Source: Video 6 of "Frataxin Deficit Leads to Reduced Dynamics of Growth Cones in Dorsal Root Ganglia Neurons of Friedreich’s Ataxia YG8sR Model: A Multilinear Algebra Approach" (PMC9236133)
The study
The authors culture sensory neurons from the dorsal root ganglia of adult mice that model Friedreich's ataxia, a disease caused by low levels of the mitochondrial protein frataxin. They film the growth cones, the motile tips of growing axons and neurites, and compare them with those of control mice (Y47R).

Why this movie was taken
It is one of six example time-lapses, three from control mice and three from YG8sR mice. This one shows a living growth cone from the third YG8sR mouse, 2 months old. YG8sR mice lack mouse frataxin and carry a human frataxin transgene with about 250–300 GAA repeats, so they make little frataxin. Imaging is phase contrast with a 40× objective, with no fluorescent marker, in a single panel. The methods give one image every 30 s for 1 h, which fits the 120 frames. No clock or scale bar is visible in the frames supplied.

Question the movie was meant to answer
How do the shape and position of a growth cone from a frataxin-deficient neuron change over an hour, and how far, how fast and in which direction does it move?

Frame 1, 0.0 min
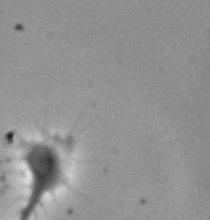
This is the tip of a sensory axon or neurite from an adult dorsal root ganglion. The neurite shaft, packed with microtubules, supplies membrane, organelles and mitochondria to the growth cone. In growth cones generally, actin assembles at the leading edge and myosin helps pull it rearward. Where adhesions grip the substrate, that flow is converted into traction, the edge advances and microtubules follow. Actin turnover, motors and transport all use ATP. Frataxin supports iron-sulphur cluster assembly for the respiratory chain, so its shortage could starve the tip of energy or disturb the cytoskeleton through oxidative stress or calcium. The movie tests how this tip moves and reshapes, though one cell without its control cannot assign a cause.

At the start, the growth cone is compact and club-shaped: most of its cytoplasm sits in a thick, phase-dark bulb with a strong halo, tapering into the shaft. Its thin peripheral domain is sparse, with a small patch of probable lamella lying just beyond the bulb's distal flank and faint filopodia reaching ahead and to the sides. Such a swollen form could be a paused cone or resemble a retraction bulb, but the distal protrusions suggest that it still explores. A single frame cannot show whether it is advancing.

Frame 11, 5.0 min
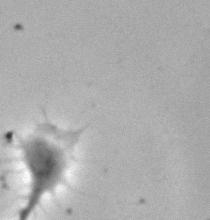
The growth cone is exploring rather than collapsing: it is rebuilding its thin peripheral domain ahead of the bulb. The small distal patch widens into a veil across the front, its outline changing from minute to minute. From about 2.5 min a filopodium stands at one corner, and by 5 min the opposite corner has drawn out into a tapering spike, with a concave edge between them. This fits branched actin filling membrane between bundled filopodia, with tension holding the edge between anchored tips, though adhesions are not visible here.

The thick central cytoplasm follows only modestly. The bulb's front edges forward and its body looks broader and less dark by 5 min, probably because it is flattening, though a focus change could contribute. The shaft keeps its course. Protrusion therefore leads while bulk advance lags, which weakens the retraction-bulb reading. This frataxin-poor tip can still power actin remodelling, but whether the new veil will hold is unknown.

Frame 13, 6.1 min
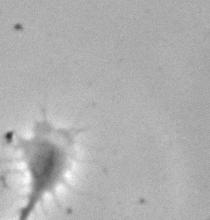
The growth cone is redistributing its protrusion rather than advancing. Membrane fills in at the base of the standing filopodium, where the veil becomes a squared lobe reaching slightly farther forward, while the web behind the opposite spike narrows and the spike swings to a flatter angle. Growth at one corner and loss at the other within about a minute suggests that local actin assembly outpaces rearward flow at the first and falls behind at the second. The filopodium keeps its place, so it may be anchored and serve as a scaffold for the lobe.

The bulb is also spreading: its shoulder on the filopodium's side pales and draws out into a small lateral point, leaving the thickest cytoplasm as a narrower strip along the opposite side. This supports the earlier idea of flattening, though the brief dimming at 5.5 min is an illumination change. The thick cytoplasm's front and the shaft show no clear net advance.

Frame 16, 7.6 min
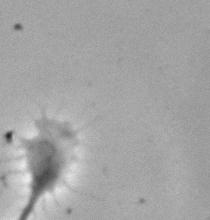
The growth cone is joining its two protruding corners into one continuous leading edge. Between 6.6 and 7.6 min, membrane fills the concave gap between the standing filopodium and the opposite spike, so the corner that was losing ground at 6.1 min has recovered. The spike first swings forward and lengthens, then shortens until only a faint trace remains, while a phase-dense patch builds at its base. This patch is probably a ruffle or folded membrane, perhaps fed by the retracting spike, although local cytoplasmic thickening would look similar. The filopodium sways but keeps its base, consistent with a pivot or partial anchor.

Within the bulb, the front half pales and the densest cytoplasm now lies toward the neck. The front is probably thinning as it spreads, rather than the whole bulb retreating, because its outline barely moves. The lateral point broadens, then narrows again. The cone is consolidating its front, still without clear bulk advance.

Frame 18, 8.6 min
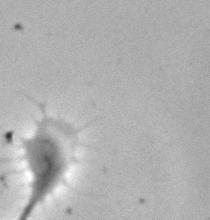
The growth cone is probing ahead again from both front corners. The standing filopodium thickens and tilts outward by 8.1 min, then reaches much farther by 8.6 min as a thin process with a sharp bend and a small swelling at the bend. New actin probably assembled at its tip, and the bend may mark a contact or a buckle. At the opposite corner, a clear spike reappears along the earlier faint trace, so it either regrew or had partly lifted out of focus rather than fully retracted.

The phase-dense patch spreads into an arc along the leading edge and then fades. This favours a transient ruffle or fold over lasting cytoplasmic thickening. Meanwhile the lobe at the filopodium's base narrows.

Within the bulb, dense material now forms a curved strand reaching from the neck toward the centre, possibly microtubules and organelles moving forward. The rear tapers more smoothly and the bulb's front edges slightly forward, but the cone as a whole still makes little net advance.

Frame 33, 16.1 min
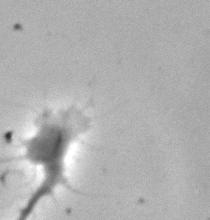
The growth cone now begins a modest bulk advance, and its rear is consolidating into new shaft. The bulb's front creeps forward, but its rear changes more: from about 12 min the broad taper narrows, and by 16.1 min a distinct neck stands where thick cytoplasm lay. Cytoplasm was probably drawn forward as cortical actomyosin squeezed the rear around bundled microtubules. The curved dense strand fits this, straightening between 11 and 15 min into a line from neck to front, on the side away from the lateral shoulder. It may be a microtubule-organelle bundle, though a thick fold is possible.

The leading edge keeps turning over. A patch builds at the spike's corner by 11–12 min, a lobe rises at the filopodium's corner by 13.6 min, spikes dominate at 15.1 min, and an irregular veil follows. A fine lateral process persists where the shaft bends, perhaps as a tether. The shoulder remains, so the cone has not clearly committed to one direction.

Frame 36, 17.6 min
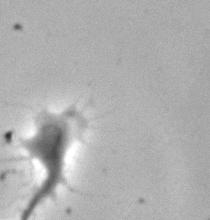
The growth cone is turning more of its rear into shaft by withdrawing the back of its lateral shoulder. The shoulder's rear corner pulls in slowly until 17.1 min, then faster by 17.6 min, so the squarish bulb becomes a wedge with one drawn-out side point. Probably actomyosin tension overcame adhesion at the rear corner, while the remaining point is still held. A fine process reaching toward the retreating corner stays behind and may be a retraction fibre.

The neck has lengthened and runs smoothly into the dense strand, which darkens where they meet. This supports cytoplasm gathering around a microtubule-organelle bundle. The shaft's bend also softens, suggesting tension along it.

The bulb's front hardly advances, so this interval is mainly consolidation. Ahead of it, the veil fills out at the spike's corner by 17.1 min, then thins behind a dense rim, probably a ruffle, with fine filopodia beyond. The cone is becoming more streamlined, but the side point still leaves its direction open.

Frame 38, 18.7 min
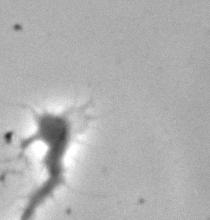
The growth cone abruptly contracts, losing most of its spread membrane while its thick cytoplasm jumps forward. At 18.2 min it still has its wedge shape and front veil, despite dimmer illumination. By 18.7 min the veil beyond the spike's corner has gone, leaving a few fine processes, probably filopodia or retraction fibres. The lateral shoulder has emptied into a thin side process whose outer end stays near the old side point, so that adhesion probably held while the web pulled in.

The bulb becomes darker and more compact with a blunt front, suggesting that flattened cytoplasm has rounded up. Its dense front moves forward by about a quarter of the starting bulb's width into ground the veil had covered, and its wide rear pulls up still more. This is therefore a collapse of the spread margin, not retraction of the neurite. The neck and shaft thicken and the bend sharpens, reversing its earlier softening, as if tension had dropped or some cytoplasm had been pushed back. Loss of adhesions at the rear and side under actomyosin tension, or a burst of contraction, would fit this speed; a calcium rise is only a guess.

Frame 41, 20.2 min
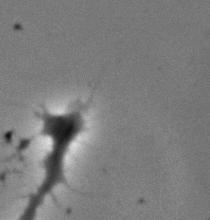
The growth cone rebuilds its front within about 1.5 min and keeps surging forward as it swings toward the spike's corner. A tapered process extends from that corner at 19.2 min, thickens at its base by 19.7 min and broadens into a lobe by 20.2 min, with a faint irregular veil and a thin filopodium ahead. The bulb's opposite flank shifts the same way, making the cone a triangle, and its thick front gains about a third of the starting bulb's width. Since 17.6 min the cone's centre has covered more than half a bulb width, its fastest movement so far. New adhesions at this corner probably pull the cytoplasm over, while contraction brings up the rear. The dimmer illumination at 20.2 min makes its darkening unreliable as a sign of thickening.

The side process thins to a thread and then fades from view, leaving a dense remnant at its old end. This supports an adhesion strong enough to outlast the process, though an unresolved thread may remain. The swing begins before the thread fades, so loss of this restraint may help but does not start it.

The shaft's bend softens again, consistent with renewed tension, while fine side processes along it may be tethers or new filopodia.

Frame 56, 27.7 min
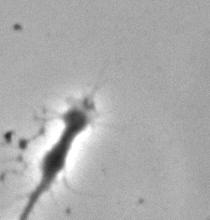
The growth cone has committed to the spike's corner and is reshaping from a broad triangle into a narrow, aligned tip. Its opposite corner withdraws mostly by 22.7 min, leaving fine, partly beaded processes that are probably retraction fibres; one runs back to the dense side remnant, so that old attachment is still linked to this corner. After the earlier surge the thick cytoplasm slows, pauses from about 22.7 to 25 min, then moves on modestly toward the retained corner. Thin membrane there keeps turning over: a lobe gives way to a veil, then by 27.7 min a dense, looped patch, probably a ruffle. A long, straight filopodium lies ahead along the new axis and may guide or anchor it.

Cytoplasm is meanwhile gathering into a swelling just ahead of the former shaft bend, close to where the starting bulb lay. This segment broadens from about 22.7 min and becomes compact and dense by 27.7 min, while the segments on either side narrow. Cortical contraction may be squeezing material into it from the cone, the shaft or both. Stalled organelles, including mitochondria, are possible but unlabelled here. The straighter course suggests sustained tension.

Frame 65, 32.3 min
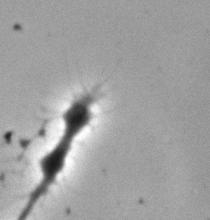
The growth cone separates its cytoplasm into two dense masses joined by a thin neck, while its tip keeps probing along the chosen axis. The dense patch at the front merges with the cone at 28.2 min, briefly broadening it, and the cone is compact again by 29.2 min. This fits a ruffle folding back, with its material absorbed. A tapered process follows at 30.3 min, shortens to a stubby spike by 30.8 min, and gives way to a pointed veil with several fine filopodia fanned ahead by 32.3 min.

The neck narrows most between 29 and 31 min as the cone rounds up and darkens, even in normally lit frames. Cortical tension is probably squeezing cytoplasm to both sides of the microtubule core. The rear swelling stays in place and grows an angular side corner, perhaps held by an adhesion, so it is not yet feeding the tip. The curved side process beside it fades, probably by retraction. Steering persists, but the cone's front gains little ground.

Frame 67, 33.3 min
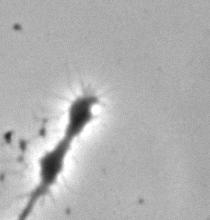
The growth cone draws its pointed front veil into a compact, hooked tip while its filopodia probe more widely. By 32.8 min the thick cytoplasm has lengthened forward and the veil looks shorter and more diffuse, although the frame is dim. By 33.3 min a dense lip curls around the front toward the chosen side. Probably the veil folded back as a ruffle or cytoplasm filled its base, since the cone's front gains slightly. The very bright pocket inside the hook is probably concentrated phase halo, but a fluid-filled bleb is possible.

The angular corner on the cone's opposite flank smooths away, consistent with a lost adhesion or cortical tension. Fine filopodia now fan ahead and toward that flank, and a faint veil lies straight ahead, so the cone still samples other directions while its dense tip stays on the chosen side.

The rear swelling lengthens slightly and its side corner blunts, but it stays put. The neck persists, so there is still no clear transfer of this cytoplasm to the tip.

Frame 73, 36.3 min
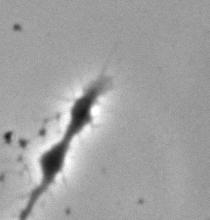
The growth cone resumes advance along its chosen side by turning the hooked tip into a leading process. The hook unfolds into a tapered extension by 33.8 min, which thickens into a bent, dense-ended arm by 35.3 min. A thin looped veil spreads beyond it at 35.8 min and is partly filled by 36.3 min, with a long filopodium ahead. Protrusion probably comes first, then cytoplasm and perhaps microtubules enter its base. The fan toward the opposite flank thins, so protrusion is again concentrated on the chosen side, though the thickest part of the cone barely moves.

A small side point with fine processes forms on the flank behind the former hook, perhaps a new adhesion.

The rear swelling now shifts slightly forward in outline: its back tapers into shaft while its front shoulder fills. This is the first hint that its cytoplasm is being drawn toward the tip, but the narrow neck still separates the masses. The beaded thread from the old side remnant lengthens toward the cone, gaining a new bead nearer it. It probably records successive attachments of the trailing flank, drawn out as the tip moves on.

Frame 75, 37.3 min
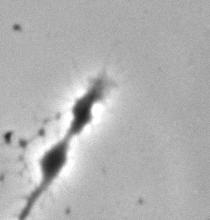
The neurite is squeezing its cytoplasm more sharply into two masses, while the growth cone's tip spreads from a single leading process into several small points. The neck thins and pales by 37.3 min, and the cone's rear ends more abruptly. Meanwhile the rear swelling fills out on the flank facing the chosen side, changing from a lopsided wedge to a more even diamond. Cortical actomyosin is probably pinching the neck around its microtubules and pushing cytoplasm into both masses, though stretching of the neck could contribute. This weakens the hint at 36.3 min that the swelling was starting to feed the tip: it is rounding out rather than clearly emptying forward.

At the front, the looped veil gives way to a ragged fringe with points ahead and to both sides, and the long filopodium is no longer distinct. Membrane is probably being lost between actin-supported points as the tip samples again. The small point on the cone's flank blunts, so any adhesion there was brief. The shaft smooths and straightens, consistent with tension, but the cone gains little ground.

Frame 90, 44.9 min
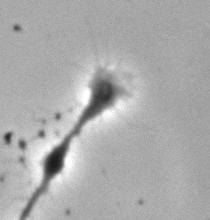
The growth cone brings its thick cytoplasm up into ground its membrane had already probed, turning its old rear into shaft. From 38 min the cytoplasm lengthens forward and its thickest part shifts ahead by about half a starting bulb width within two minutes, while the rear tapers. By 42.4 min it forms a broad club, and by 44.9 min a fan occupies the former fringe. Over this interval the cone's rear gains nearly a bulb width but its dense front only about a third, so this is mainly engorgement and consolidation: cytoplasm, probably with microtubules and organelles, catches up with the leading edge.

A dense patch at the chosen corner at 41.3 min, probably a ruffle, merges or flattens before a thin veil spreads there by 43.4 min. Veil now flanks both sides and filopodia point ahead, so steering remains open.

The neck thickens briefly, then lengthens, with a small nub marking the cone's former rear corner, perhaps an old adhesion. The rear swelling rounds up, then narrows to a spindle without moving, and its outline shrinks by about a tenth. Some of its cytoplasm may have passed forward, although a change in thickness or stretching could also slim it. The beaded side remnants stay behind.

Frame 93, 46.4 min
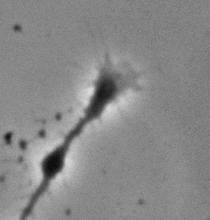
The growth cone shifts its protrusion back toward the chosen side. By 45.4 min the veil on the opposite front corner has mostly pulled in, while the spike at the chosen corner shortens to a dense stub with a thin looped veil beside it. That veil fills out by 45.9 min and becomes a broad, ragged lamella by 46.4 min, probably as branched actin spreads membrane between small filopodia. A pointed process still reaches straight ahead, so steering is biased rather than settled.

The cone's rear meanwhile changes from a smooth taper to a blunt shoulder above the neck. Fine side processes there, and the corner that sharpens and then softens, suggest old adhesions resisting contraction. The thick cytoplasm becomes longer and narrower and keeps creeping forward while the rear hardly moves, so the body is being stretched.

The rear swelling rounds from a spindle back into a diamond without moving. Its outline does not regain the area it lost while slimming, so this is probably reshaping by cortical tension; it neither confirms nor rules out the earlier forward transfer.

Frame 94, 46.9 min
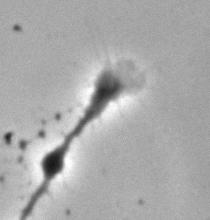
The growth cone strengthens its turn toward the chosen side as thick cytoplasm begins to follow the new lamella. Within 30 s the ragged lamella becomes a fuller, rounded fan of two shallow lobes reaching slightly farther out, probably because branched actin fills the gaps between its small points. The pointed process straight ahead shrinks to a faint filopodium, so protrusion there is losing ground.

Behind the fan, the densest cytoplasm shifts sideways and draws out into a shoulder at the lamella's base, while the cone's front pales. The front has probably flattened as traction from the fan pulls material across, although brighter illumination exaggerates the paling. Faint streaks there could be splayed cytoskeletal bundles.

The blunt rear shoulder smooths into a taper, so any adhesion holding that corner has probably released. The rear swelling rounds slightly but stays put, and so is not visibly supplying this turn.

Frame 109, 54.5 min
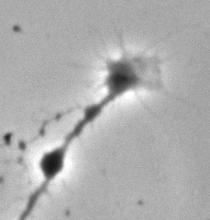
The growth cone now advances as a whole along its chosen side, with front, thick centre and rear all moving on by more than half a starting bulb width, and turns its rear into new shaft. The thick taper persists until 49.4 min, then pinches by 50.4 min, leaving a small varicosity that stays put while the neck ahead of it lengthens and thins. Probably cortical actomyosin squeezed the rear around microtubules, stranding some cytoplasm, much as at the older swelling, which also stays in place and rounds up.

At the front, a dense knob, probably a ruffle, stands beneath a long filopodium at 49.4 min, while the fan of 46.9 min breaks up and shrinks to a spike by 51.9 min. Thick cytoplasm moves forward even as this veil retracts, so advance does not need a continuously spreading lamella. The cone then broadens at 53.4 min and, by 54.5 min, compacts behind a new squared veil reaching farther out. Filopodia radiate widely, so exploration continues. The beaded side thread is again traceable toward the new varicosity, probably a persistent retraction fibre.

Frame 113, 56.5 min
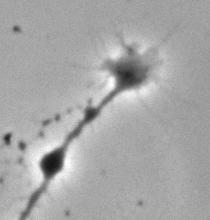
The growth cone keeps moving forward and turns more of its rear into shaft. By 55.0 min, thick cytoplasm fills the base of the squared veil. The cone's back then rounds up and pulls in, and by 56.5 min a longer, smooth neck separates it from the new varicosity. Traction at the front and cortical squeezing around microtubules probably act together.

Protrusion is less one-sided than before. The squared veil gives way to a ragged front, and by 56.0 min a concave web spans two filopodia, one extending far ahead, nearly in line with the shaft. By 56.5 min the web has withdrawn, leaving a dense knob, probably a ruffle, at the other filopodium's base. A pointed lobe also grows on the opposite flank, so steering has reopened even as the cone advances.

The varicosity compacts and sprouts a short side process, perhaps a filopodium or a remnant of the beaded thread. That thread now looks like separate beads, suggesting it is breaking up, though fine links may be unresolved. The older swelling stays put.

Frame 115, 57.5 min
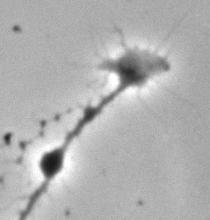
The growth cone stretches sideways, pulling in two nearly opposite directions across the shaft's axis. By 57.0 min, a thin veil fans out on the flank away from the beaded thread, beside the long forward filopodium, while the pointed lobe on the thread's flank lengthens. By 57.5 min the veil's forward corner has pulled back and the veil has become a tapered arm with a dense tip, probably a ruffle or folded rim. The filopodium ahead persists, so it may still be attached although the membrane at its base has withdrawn.

The dense knob at the other filopodium's base merges into the cone, which supports a transient ruffle. The cone's front half pales as the arm fills, suggesting that thick cytoplasm is flattening under opposing traction. Such a tug-of-war leaves steering unresolved.

The rear tapers slightly more into the neck, but the cone gains little ground. The varicosity's side process shortens, suggesting a labile filopodium or retracting remnant, while the older swelling stays put.

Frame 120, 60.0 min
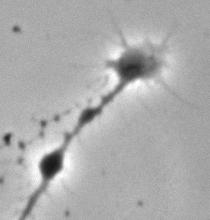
The growth cone ends the tug-of-war without a winner: both lateral protrusions give way and its cytoplasm rounds up, yet its thick centre still creeps forward along the established course. The tapered arm collapses first, within 30 s, leaving a thin veil that widens by 59.0 min and reaches the forward filopodium's base by 59.5 min. By 60.0 min this veil has shrunk to a short, denser lobe, probably as rearward flow and contraction outpaced actin assembly. The opposite lobe shortens mainly in the last minute. Straight filopodia still radiate ahead and to the arm's flank, so exploration continues.

The varicosity lengthens along the shaft and a slight thickening stands out in the neck ahead of it, perhaps cytoplasm being redistributed. The older swelling stays put.

Over the hour, this frataxin-poor tip has moved about four starting bulb widths in bouts, leaving new shaft behind, although much of its protrusion was reversed. It can clearly sustain outgrowth; a single cell cannot show whether low frataxin slowed it, and without a scale bar I cannot give a speed in micrometres.

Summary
This sensory neurite tip explores with actin-rich veils and filopodia. Adhesion and actomyosin tension probably then draw thick cytoplasm forward, while microtubules stabilise new shaft behind. Until about 10 min the club-shaped cone mostly remodelled, rebuilding its front veil (5–8 min) with little advance; it then began to move and narrowed its rear into a neck by 16.1 min. At 18.7 min it lost most of its spread margin, yet its thick cytoplasm jumped forward: between 17.6 and 20.2 min the cone's centre covered more than half a starting bulb width, its fastest movement. It swung toward one front corner, paused from about 22.7 to 25 min, and by 32.3 min its cytoplasm formed a tip and a rear swelling close to the starting site; that swelling then stayed put. The tip moved on, left a second varicosity from about 50 min, and finished rounded with radiating filopodia. Individual protrusions were often reversed, whereas bulk movement came in bouts but was never lost.

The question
The movie answers this partly. Shape is clear: a club (0.0 min) becomes a squarish bulb (16.1), a compact tip with a rear swelling (32.3), a tapered cone with a lamella (46.4) and a rounded bulb behind two varicosities (60.0). The cone's centre moves roughly four starting bulb widths. It is slow before 16.1 min, then covers a little over twice as much per quarter-hour. It follows the old shaft's line at first, then curves gently toward the chosen side, by roughly 25° in all. Without a scale bar, I cannot give micrometres or absolute speed. If the paper's clips share one scale, this cone travels about as far as the first Y47R cone and clearly less than the other two, and about as far as the other two YG8sR cones. Three cells per genotype cannot establish a difference.

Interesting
1. The neurite leaves stationary varicosities in new shaft (32.3–60.0 min). In older YG8R mice, cultured sensory neurons form axonal spheroids that retain mitochondria, while the controls in that study did not (PMC5583981). However, the first Y47R cone here also splits its cytoplasm and leaves a similar fixed swelling, as does the second YG8sR cone, so low frataxin is not needed to make one. They could be cytoplasm stranded at old adhesions or stalled organelles; the cause is unknown. Image mitochondria, microtubules and calcium, and compare swelling frequency and lifetime between genotypes.

2. Beaded remnants accumulate mainly along one flank (32.3, 46.4 and 60.0 min). They could be retraction fibres left by strong adhesions or shed membrane. I am fairly confident most derive from the cone, because the largest appears where the side process withdrew at 18.7–20.2 min and a beaded thread then lengthens toward the advancing tip, but some debris is possible. A membrane dye and interference reflection microscopy would test this.

3. The cone's margin collapses at 18.7 min just as its body makes its fastest advance, and its front is rebuilt within about 1.5 min. Release of the side and rear may have let stored tension pull the cytoplasm forward, or a contraction may have reset polarity; the coincidence is clear, but the cause is a guess. Film calcium, actin and adhesions together, and test brief calcium buffering or myosin II inhibition, with many cells per genotype.

